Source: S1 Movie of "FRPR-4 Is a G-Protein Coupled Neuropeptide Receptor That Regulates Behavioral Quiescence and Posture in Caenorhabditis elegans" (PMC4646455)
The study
The authors test what the G-protein coupled receptor FRPR-4 does in the nematode C. elegans. They test which peptides act on it in cultured cells, and observe the behavior of worms with raised or reduced frpr-4 function.

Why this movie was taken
It compares the spontaneous behavior of two genotypes side by side. Left well: several wild-type first-day adults. Right well: several first-day adults of strain NQ480, which carry an integrated multi-copy array of the frpr-4 gene (overexpression). The first frame is labelled "wild type" and "frpr-4 over expression"; the last frame has no labels. The image is greyscale transmitted light and no fluorescent marker is shown. The wells are probably the concave PDMS wells with agar and bacterial food described in the methods, but the caption does not say so. Playback is 16 times real speed; the real frame interval, total duration and scale are not stated for this movie, and no clock is visible.

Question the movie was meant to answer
How does the movement of adults with extra frpr-4 copies compare over time with that of wild-type adults?

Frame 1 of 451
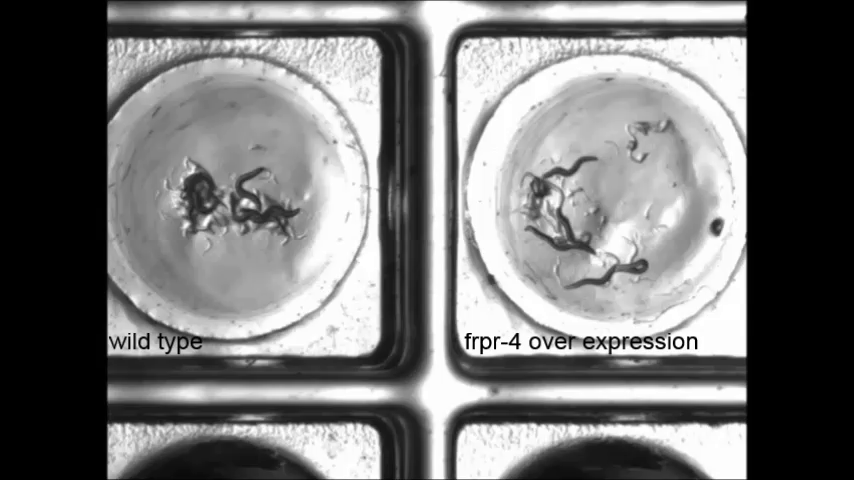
Each adult crawls by passing bends along its body: excitatory cholinergic motor neurons contract body-wall muscle on one side while GABAergic neurons relax the other, and premotor interneurons select forward or backward travel. Neuropeptides released from neurons act through G-protein coupled receptors to shift this circuit between active states, such as roaming and dwelling on food, and quiescence. FRPR-4 is one such receptor; in cultured cells it can be activated by FLP-13 peptides, which promote stress-induced sleep, although losing frpr-4 does not block that effect of FLP-13 in worms (PMC5241116). Extra gene copies should raise its abundance and probably make its cells more responsive to their ligands, so the comparison asks whether stronger signalling changes how much, or how, the worms move.

At the start, the wild-type adults are gathered in two tangled groups near the centre of their well, with bent and overlapping bodies. The frpr-4 overexpressors are somewhat more spread out. Several hold shallow sinusoidal bends, so alternating dorsal and ventral contraction can still shape the body. The lowest adult has a tight loop at one end, but the straight part alone is about one adult long, so the loop is probably a second adult folded double against it. That fold could be abnormally deep bending or an ordinary turn caught midway. The pale curved marks around both groups are probably tracks in the food or agar, suggesting earlier crawling. One frame cannot separate moving from resting worms, and clustering alone doesn't indicate quiescence.

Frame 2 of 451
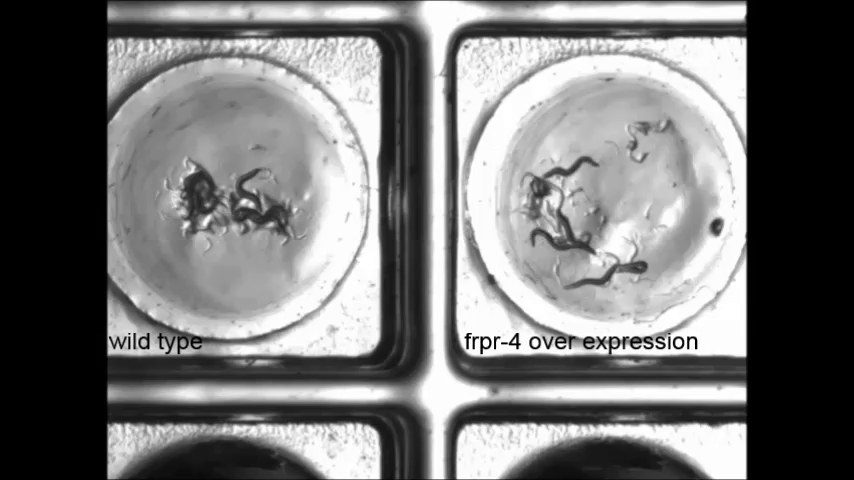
Worms of both genotypes are awake and driving their body-wall muscle, since several change posture within this single step. In the right-hand wild-type group, one adult draws in its outstretched end and bends it downward while its midbody curves more deeply, as expected when a bend passes along the body; this could be a short reversal or forward crawling, because head and tail can't be told apart. Its neighbour, arched above it, barely changes.

Among the frpr-4 overexpressors, the lower-left adult curls a nearly straight end into a hook, and the uppermost adult deepens the bend near its free end. Motor neurons can therefore still trigger quick, strong one-sided contraction despite the extra receptor copies. The adult folded double against the lowest worm tightens its fold slightly while the lowest worm itself barely moves, so that deep bend is being actively adjusted, not just held. These are mostly local movements, and one step cannot show whether the genotypes differ in travel or rest.

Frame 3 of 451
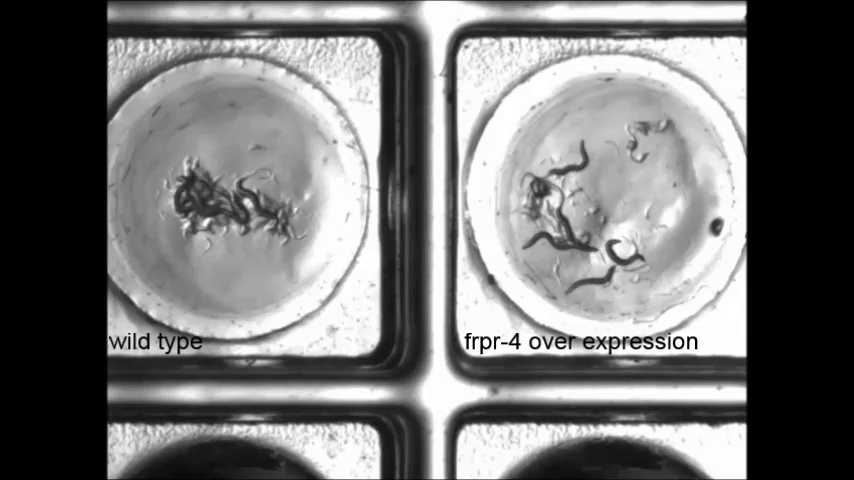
This image almost certainly sits out of sequence, so it shows postures the worms can take but not how fast or in what order they took them. Animals in both wells change at once and several times more than in the step before, which independent worms would hardly do together, and the scene fits a moment about 16 frames later in the run.

Read as a still, it helps sort the bodies. The tight loop beside the lowest frpr-4 overexpressor belongs to a second adult, which here lies open in a broad C while the lowest worm keeps its shallow bend. The uppermost adult points its free end sharply upward, and the lower-left adult holds a gentler curve than its earlier hook. Motor neurons in these animals can therefore both impose and release deep bends.

In the wild-type well, dark bodies bridge the two groups, so wild-type adults also move between them within their patch. No difference in speed or travel between the genotypes can be drawn from this step.

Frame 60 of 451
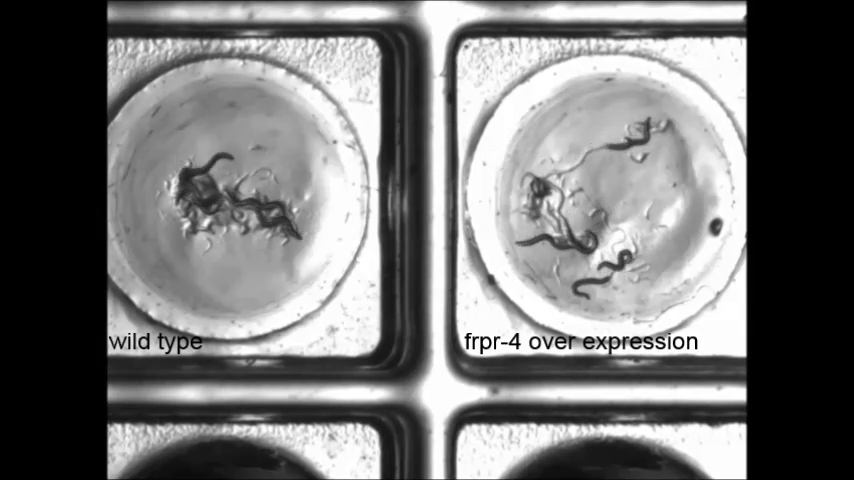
Extra FRPR-4 does not abolish locomotion: two overexpressors turn body bends into real travel here. The sequence resumes near its opening postures. The uppermost adult swings its free end up and down several times with little progress, then crawls away from its group toward the upper right, leaving a fresh pale track. The swinging end leads, so it is probably the head and the travel forward. The adult first folded against the lowest worm opens, loops down beside it, recoils into a C, crawls up toward the middle of the well and pauses there, then returns to lie tightly bent beside the lowest worm, so its motor circuit can switch direction, by reversal or turning.

Others barely travel. The lowest adult holds its posture for most of the interval and hooks its far end only as that neighbour returns, perhaps after touch. The lower-left worms mainly curl one end.

Wild-type adults are at least as active: they reshape and slide vigorously among the same tracks, probably dwelling on food, and one now extends out of the left group. Nearly a fifth of their visible outline changes from one frame to the next, against about a sixth in the overexpressors. Activity is thus uneven among the overexpressors, but quiescence remains unproven.

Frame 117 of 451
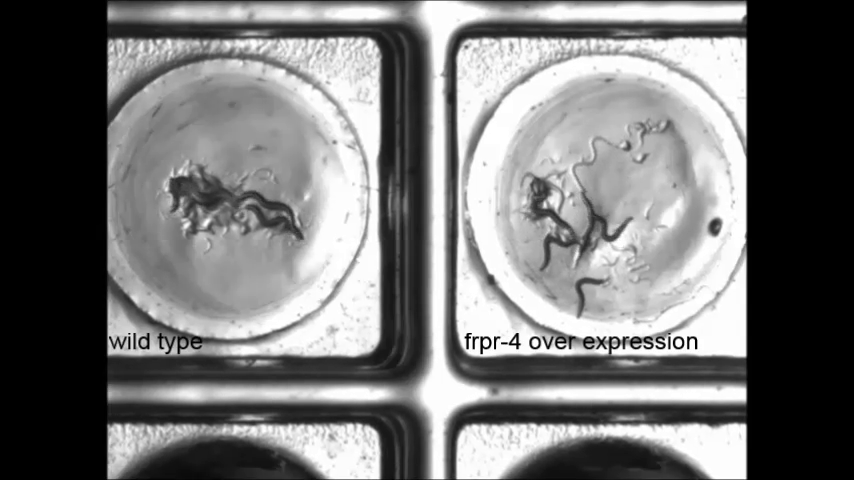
Overexpressors appear to alternate still pauses with bursts of crawling, rather than moving weakly all the time. The uppermost adult keeps almost the same posture through the first third of the interval. It then coils one end tightly, loops again, and crawls back down to the others, leaving a strongly sinusoidal track. Its motor circuit and muscle therefore work, and the coiling probably was an omega-like turn, though its depth may also reflect altered posture control. The formerly coiled lower adult uncoils and joins the group, where bodies bend deeply and one ends in a U beside the newcomer.

The lowest adult is the best candidate yet for quiescence: after unrolling its hook early on, it holds one angular bend to the end. Strong FRPR-4 signalling could suppress motor drive this way, but feeding and arousability can't be judged.

Wild-type adults draw in the extended worm and keep adjusting their waves within the same patch, so low displacement alone does not separate the genotypes.

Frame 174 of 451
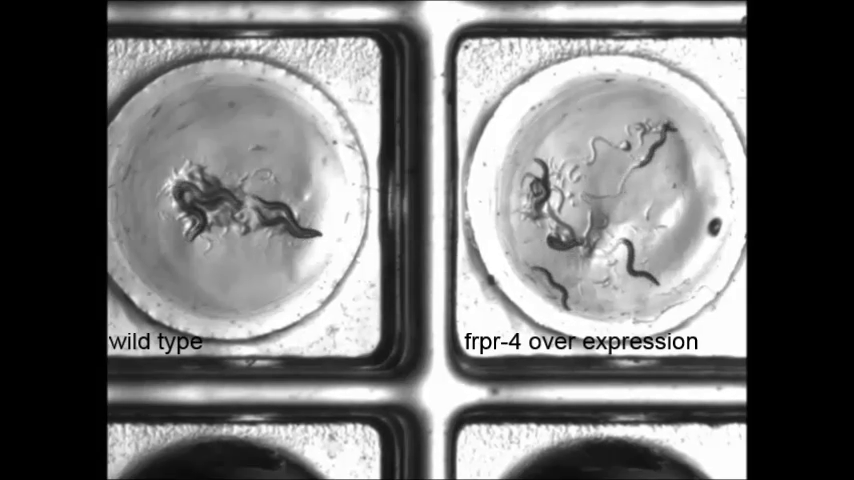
The overexpressors are now mostly in an active bout, and the lowest adult, my best candidate for quiescence, proves readily mobile. Another worm crawls down across it, and soon no body keeps that angular posture: one adult loops at the well's edge while another bends up beside the lower-left group. Touch neurons probably roused it through the premotor interneurons, so its stillness was reversible, not paralysis, although a spontaneous restart is possible.

Two other adults leave the central cluster. One crawls up, bends sharply, then heads to the upper right along a fairly shallow track. The other comes out of the lower-left group: there two adults briefly close into a shared ring, one slides out and travels toward the lower right, and the one left behind at once curls into a compact coil that tightens and persists, again showing unusually deep bending, perhaps from altered head or body posture control.

Wild-type adults rearrange within their patch, with one worm edging outward, but they are settling, changing only about half as much of their outline per frame as at the start. Here, then, extra FRPR-4 accompanies wider dispersal, not uniformly reduced movement.

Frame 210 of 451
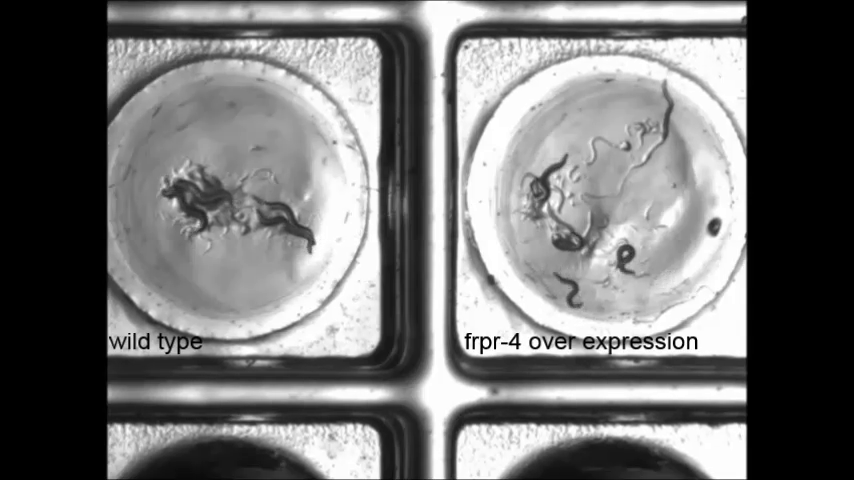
The overexpressors' active bout is breaking into stalls and sudden deep turns. The upper-right adult crawls a little farther toward the well wall, then its body stops while its leading end swings briefly, and for about the last 15 frames even that end is still. Forward drive therefore seems to have switched off first along the body and then in the head, leaving a wholly motionless worm.

The lower adult near the well's edge barely moves at first, then bends one end, doubles over in an omega-like turn and reopens into an S. Its lower-right neighbour makes slow end movements until late, when it abruptly draws back and rolls into a tight loop, probably by reversing. Both are clear of other bodies, so touch is unlikely to explain these bends. Extra FRPR-4 signalling might bias one-sided contraction, but ordinary turns remain possible.

The compact coil persists, opening slightly in the same step as that sudden loop. Wild-type adults still adjust mostly shallow bends within their patch, but one at the edge of the left group curls into a deep hook, so sharp bends are not exclusive to the overexpressors, although fully closed loops appear only among them here.

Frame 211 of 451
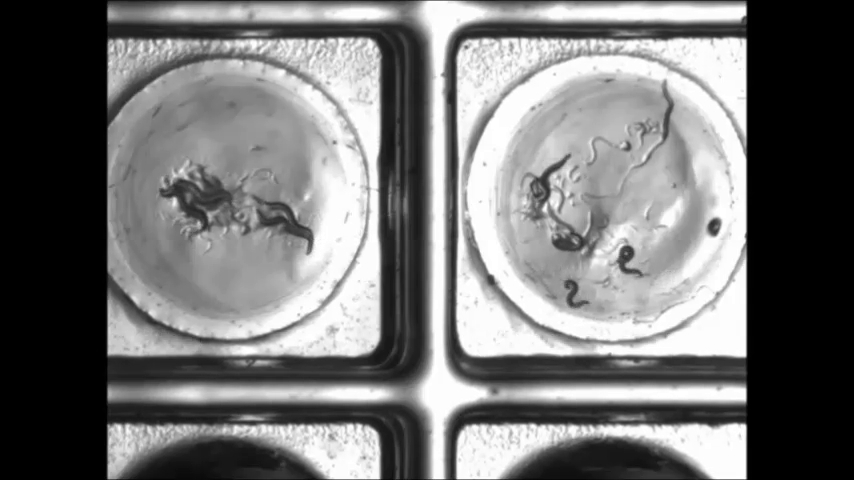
The two isolated overexpressors are still in their deep-bend episode, with motor neurons driving strong contraction mainly at one end of each body. The adult near the well's edge draws in its upper end and curls it from a nearly straight tip into a tight hook, while its opposite end reaches farther out. Its lower-right neighbour keeps its closed loop, whose opening narrows, as its free end lengthens toward the lower right. Body is probably sliding along its own curve in both, perhaps in a short reversal, but head and tail can't be identified.

The upper-right adult and the compact coil hardly change, so stalled and actively bending overexpressors coexist in the same well. This suggests that each animal's circuit switches state independently, rather than all responding to a shared disturbance.

In the wild-type well, the outermost adult swings and extends its free end into a smooth, shallow curve. The posture contrast holds, but a single step adds little weight to it.

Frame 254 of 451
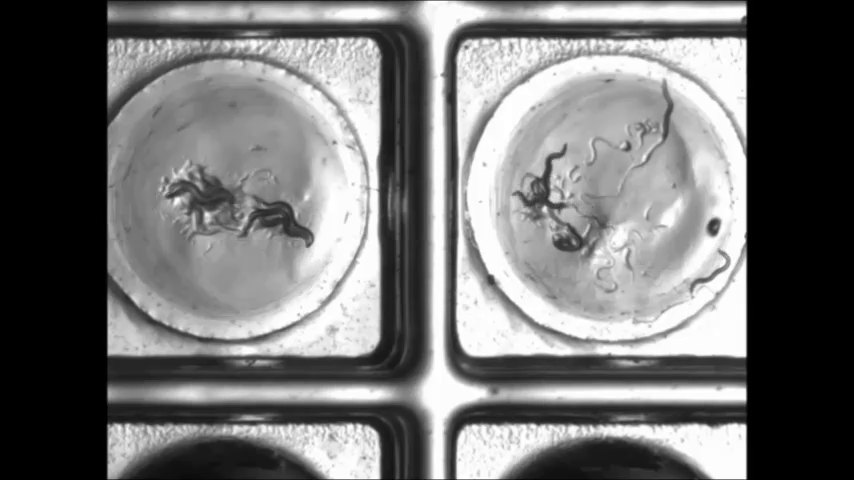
Deep bending in the overexpressors can serve as steering: the lower adult crawls out toward the right in strongly curved waves, closes into a ring, then reopens and travels back to the left-hand group. That sequence fits an omega turn, which in wild-type worms uses head motor neurons such as SMD and RIV to drive a strong ventral bend. This weakens my suggestion that such bends reflect faulty posture control, at least here, though extra FRPR-4 signalling could make them deeper or more frequent.

Its lower-right neighbour quickly opens its loop and runs to the well wall, where it slows and later mostly flexes its upper end. The upper-right adult now holds its posture throughout, its earlier end swings no longer visible, so it is a strong candidate for quiescence. The compact coil also largely persists.

Among the wild-type adults, one crosses from the left group to the right in shallow waves, staying within the tracked patch.

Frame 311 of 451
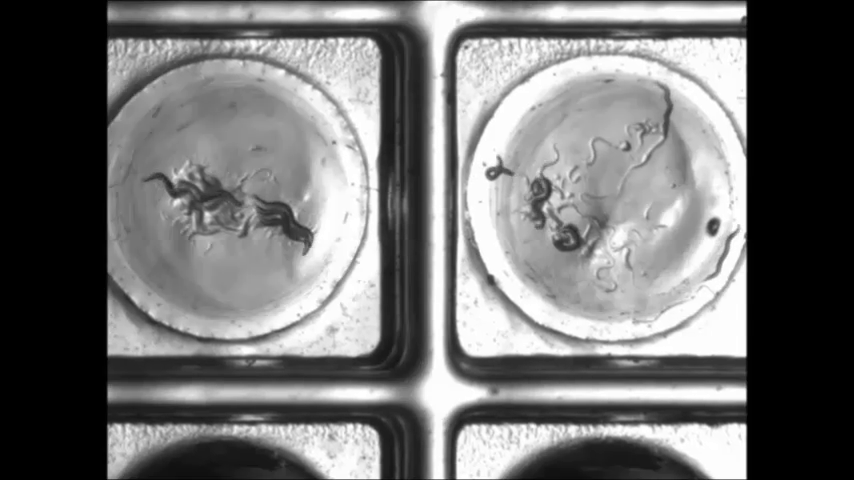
The overexpressors switch abruptly from near-stillness to vigorous bending, so they pause with their motor system intact. In the left-hand group, one adult slowly swings its free end upward, then leaves late and quickly for the wall, where its body crosses itself in a closed loop, probably an omega-like turn. The adult stretched upward mainly flexes its tip until the last few frames, then withdraws, leaving a pale track, and curls deeply around a dark round mark that has stayed fixed and is probably not a worm; reversal is likely. Almost together with it, the lower adult draws its outstretched part into its compact coil.

These near-coincident changes could reflect touch as the departing worm slid past, or a shared vibration, which would qualify my suggestion of independent switching. The upper-right adult, my candidate for quiescence, stays motionless until about frame 290 and then hooks its outer end while its body stays put. The worm at the right wall crawls slowly along it.

Wild-type adults have become quiet too: only about a third as much of their outline changes per frame as early on, mostly in shallow waves, with one extending outward late without coiling. Stillness alone therefore does not mark the overexpressors, whereas deeper bends still do, perhaps through altered head or body motor output.

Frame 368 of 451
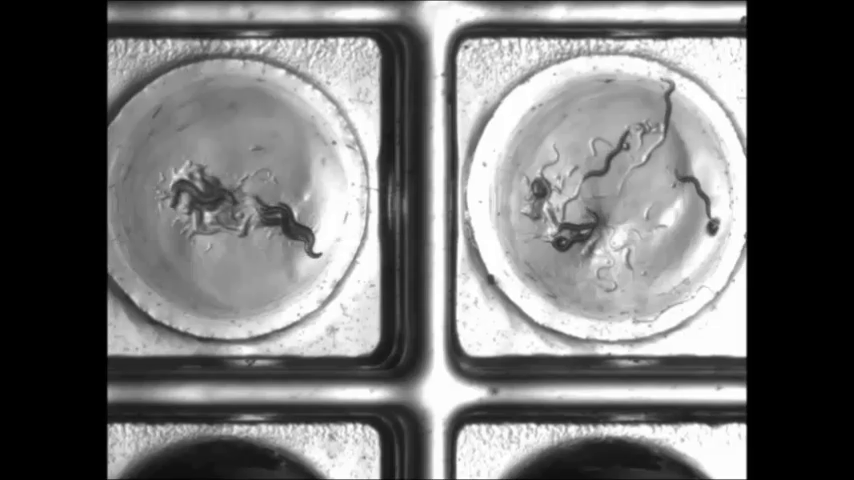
Several frpr-4 overexpressors are now in an active bout in which tight bending gives way to forward-like travel, so these bends probably reorient the worm. The adult that had withdrawn around the dark mark slips off it, loops out to the lower left, crosses over the coiled lower adult in deep S-bends and then runs to the upper right, its waves becoming shallower as it goes. The adult looped at the wall opens, coils tightly once more, crawls down and slides into the lower group. The right-wall worm hooks one end, turns back and crawls inward.

The compact coil holds its shape until those bodies reach it, then is pulled open and reshaped, and ends tangled with a neighbour in a looser pair of loops. Touch probably roused its owner, so the long coil was a reversible posture and not a fixed contracture. The dark round mark that the departing worm uncovered has not changed and should not be mistaken for the coil.

The upper-right adult is motionless for the first half and later only swings its outer end. Local head or tail bending there seems uncoupled from whole-body travel, and its stillness beside active worms favours independent switching over a shared vibration.

Wild-type adults retract the left extension and re-extend one end on the right, staying in their patch. Extra FRPR-4 signalling still accompanies deeper bends and wider dispersal, not a general loss of movement.

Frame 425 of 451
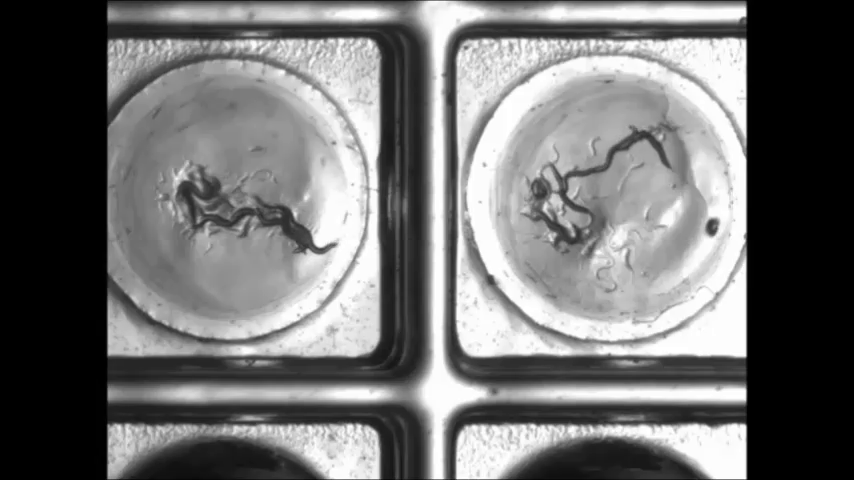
The upper-right overexpressor, my long-standing candidate for quiescence, switches back into full locomotion. It inches outward, draws back and abruptly rolls into a tight coil, opens into an S and crawls to the middle adult. No worm visibly touches it first, so the exit is probably self-generated, and its stillness was a reversible state rather than paralysis. The coil again precedes a change of heading, as an omega turn would.

The right-wall adult likewise hooks its leading end into a loop, reopens and joins the same chain of bodies. Once they overlap, one body slides down the middle adult's old track toward the left-hand group; it could be the contacted worm backing away, through touch-evoked reversal, or the newcomer pressing on.

The lower pair of loops unwinds. One worm extends, retracts into deep bends, then turns up beside the fixed dark mark, while its neighbour opens from a loop into a bent line, so the long-held coil has now gone and its owner can straighten.

These adults regroup, so dispersal is episodic. One wild-type adult also bends into a deep U before crossing toward its neighbours in waves. Deep bends are therefore not exclusive to overexpressors, although tightly closed coils are clear only among them; FRPR-4 may bias how often or how strongly these occur.

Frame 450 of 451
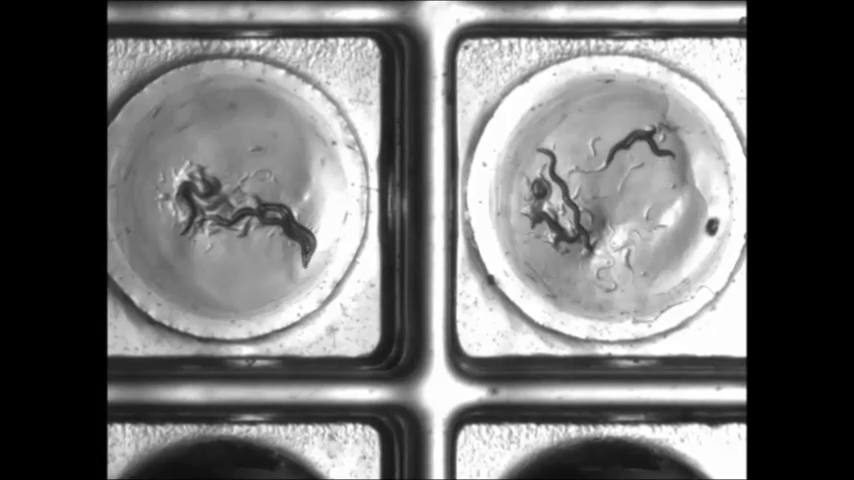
The overexpressors can release deep bends into an almost normal crawling wave. The adult curved up beside the dark mark straightens, pushes one end down past the lower group, and then holds shallow, alternating bends along its body, so its motor neurons still coordinate both sides. The chain to the upper right breaks at the same time: the contacted bodies bunch together, leaving an empty pale track, and then move little until one outer end bends late. Overlap hides who withdrew, but touch could have prompted it. No overexpressor is tightly coiled at the end of this interval, and the well is quieter than in the bouts before.

Among the wild-type adults, the outermost end extends, then abruptly draws in and folds downward against a body, its own or a neighbour's, and afterward shifts only slowly. Pauses and sharp bends are therefore shared.

Across the movie so far, extra FRPR-4 accompanies repeated, sometimes long-held coiling and uneven bouts of stillness and travel, while the wild-type adults slowly settle. It probably biases posture and state circuits, but feeding and arousability cannot be judged here, so quiescence remains unproven.

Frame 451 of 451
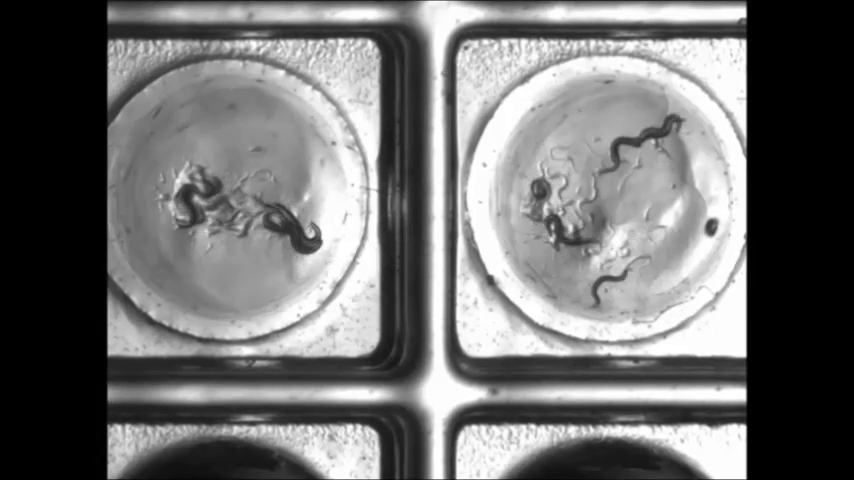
The overexpressors again have crawling waves rather than deep coils in most bodies, so raised FRPR-4 leaves alternating dorsal and ventral contraction available. The adult beside the dark round mark no longer lies there, and winding empty tracks show where worms have since crawled. A separate adult lower in the well carries a smooth wave, with a pale track continuing from one end, while one in the left group still bends into a tight arch. The upper-right adults form a strongly sinusoidal chain, hooked at its outer end.

This rearrangement is well over ten times a typical step in both wells, so the last image is probably separated by a time jump or edit; neither speed nor each worm's route can be inferred. The dark mark alone is unchanged across that jump while every worm has moved, which fits a feature of the food or agar better than a resting animal.

Wild-type adults have cleared the bridge between their groups, leaving tracks, yet remain within the same patch. One holds a deep S-bend and another a hooked end, supporting a FRPR-4 effect on bend frequency or persistence rather than a wholly new posture, and leaving quiescence untested.

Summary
Adult worms crawl by passing alternating dorsal and ventral contractions along the body, while premotor interneurons set direction and neuropeptide receptors such as FRPR-4 bias the circuit between active and quiet states. No real clock is visible, so times are frame numbers. Frame 3 is out of order (it belongs near frame 19), and frame 451 follows a jump or edit. Wild-type adults stayed in one tracked patch, consistent with dwelling on food, and slowly settled: the share of their visible outline changing per frame fell from about 19% early on to 6–8% after frame 254, although overlap hid many bodies. The overexpressors alternated stalls, tight bends and crawling, with 9–23% changing per frame and no steady decline. One crawled to the upper right by 60, and by 117 had coiled and returned, while the lowest adult held one angular bend. By 174 several were moving, and an adult left behind in the lower-left group had coiled. That coil lasted from about 152 to 330, was pulled open as other worms reached it, and was gone by 412. Another adult stopped at the upper right near 195, stayed motionless to about 290, swung only its outer end at times until about 375, then coiled and crawled back by 425. Touch, spontaneous state switching and altered posture control may all contribute.

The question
The movie answers this partly. Adults with extra frpr-4 copies do not simply move less: from frame 4 to 450 their bodies swept about twice the area that the wild-type bodies did, yet individuals also stalled for long stretches (the lowest adult at 70–122, the upper-right adult at 195–290). Wild-type adults became quiet as well, so low movement alone does not separate the genotypes. The clearest difference is posture, with tightly closed loops and coils in 84, 174–330 and 385–391, whereas wild-type adults mostly hold shallow waves. The contrast is not absolute, since wild-type adults also hook or bend deeply (184, 400–425, 451). Overlap lowers the wild-type activity values, the well holds few worms, and feeding and arousability were not tested, so quiescence remains unproven. One array strain cannot by itself tie the effect to FRPR-4. A link to FLP-13 is plausible because its peptides activate FRPR-4 in cultured cells, but losing frpr-4 does not block FLP-13-induced quiescence (PMC5241116).

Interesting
First, coiling seems to take two forms. Some loops open quickly into travel on a new heading (240–254, 385–412), like omega turns, while the lower-left coil was held for some 180 frames and opened only after contact. Crowding is unlikely to explain all of it: in the study's movies of single adults on bare agar, an overexpressor is closed into a loop in about 21% of sampled frames and a wild-type adult in about 2%. Extra FRPR-4 might both trigger turns and prolong one-sided contraction; raising another peptide receptor, CKR-1, in SMD head motor neurons likewise deepens body bends (PMC8626090). Confidence is moderate for the two forms, low for the mechanism. Single-worm tracking with calcium imaging of SMD, RIV and body muscle would test it.

Second, the upper-right adult was wholly still at 195–290, then moved only its outer end (292–311, 350–375) before crawling off without visible contact. The order suggests graded entry to and exit from a reversible quiet state. In another movie of the study, a resting overexpressor moves after a dish tap, which fits. Confidence is moderate; scoring head movement, pharyngeal pumping and arousability together would test it.

Third, stalled and active overexpressors coexist (211–254, 311–345), suggesting each worm switches state independently, perhaps with uneven array expression. Confidence is low because touch is common and several changes coincide near 306–311. Isolated worms with a co-expressed reporter, plus receptor-null and ligand-null controls, would test it.

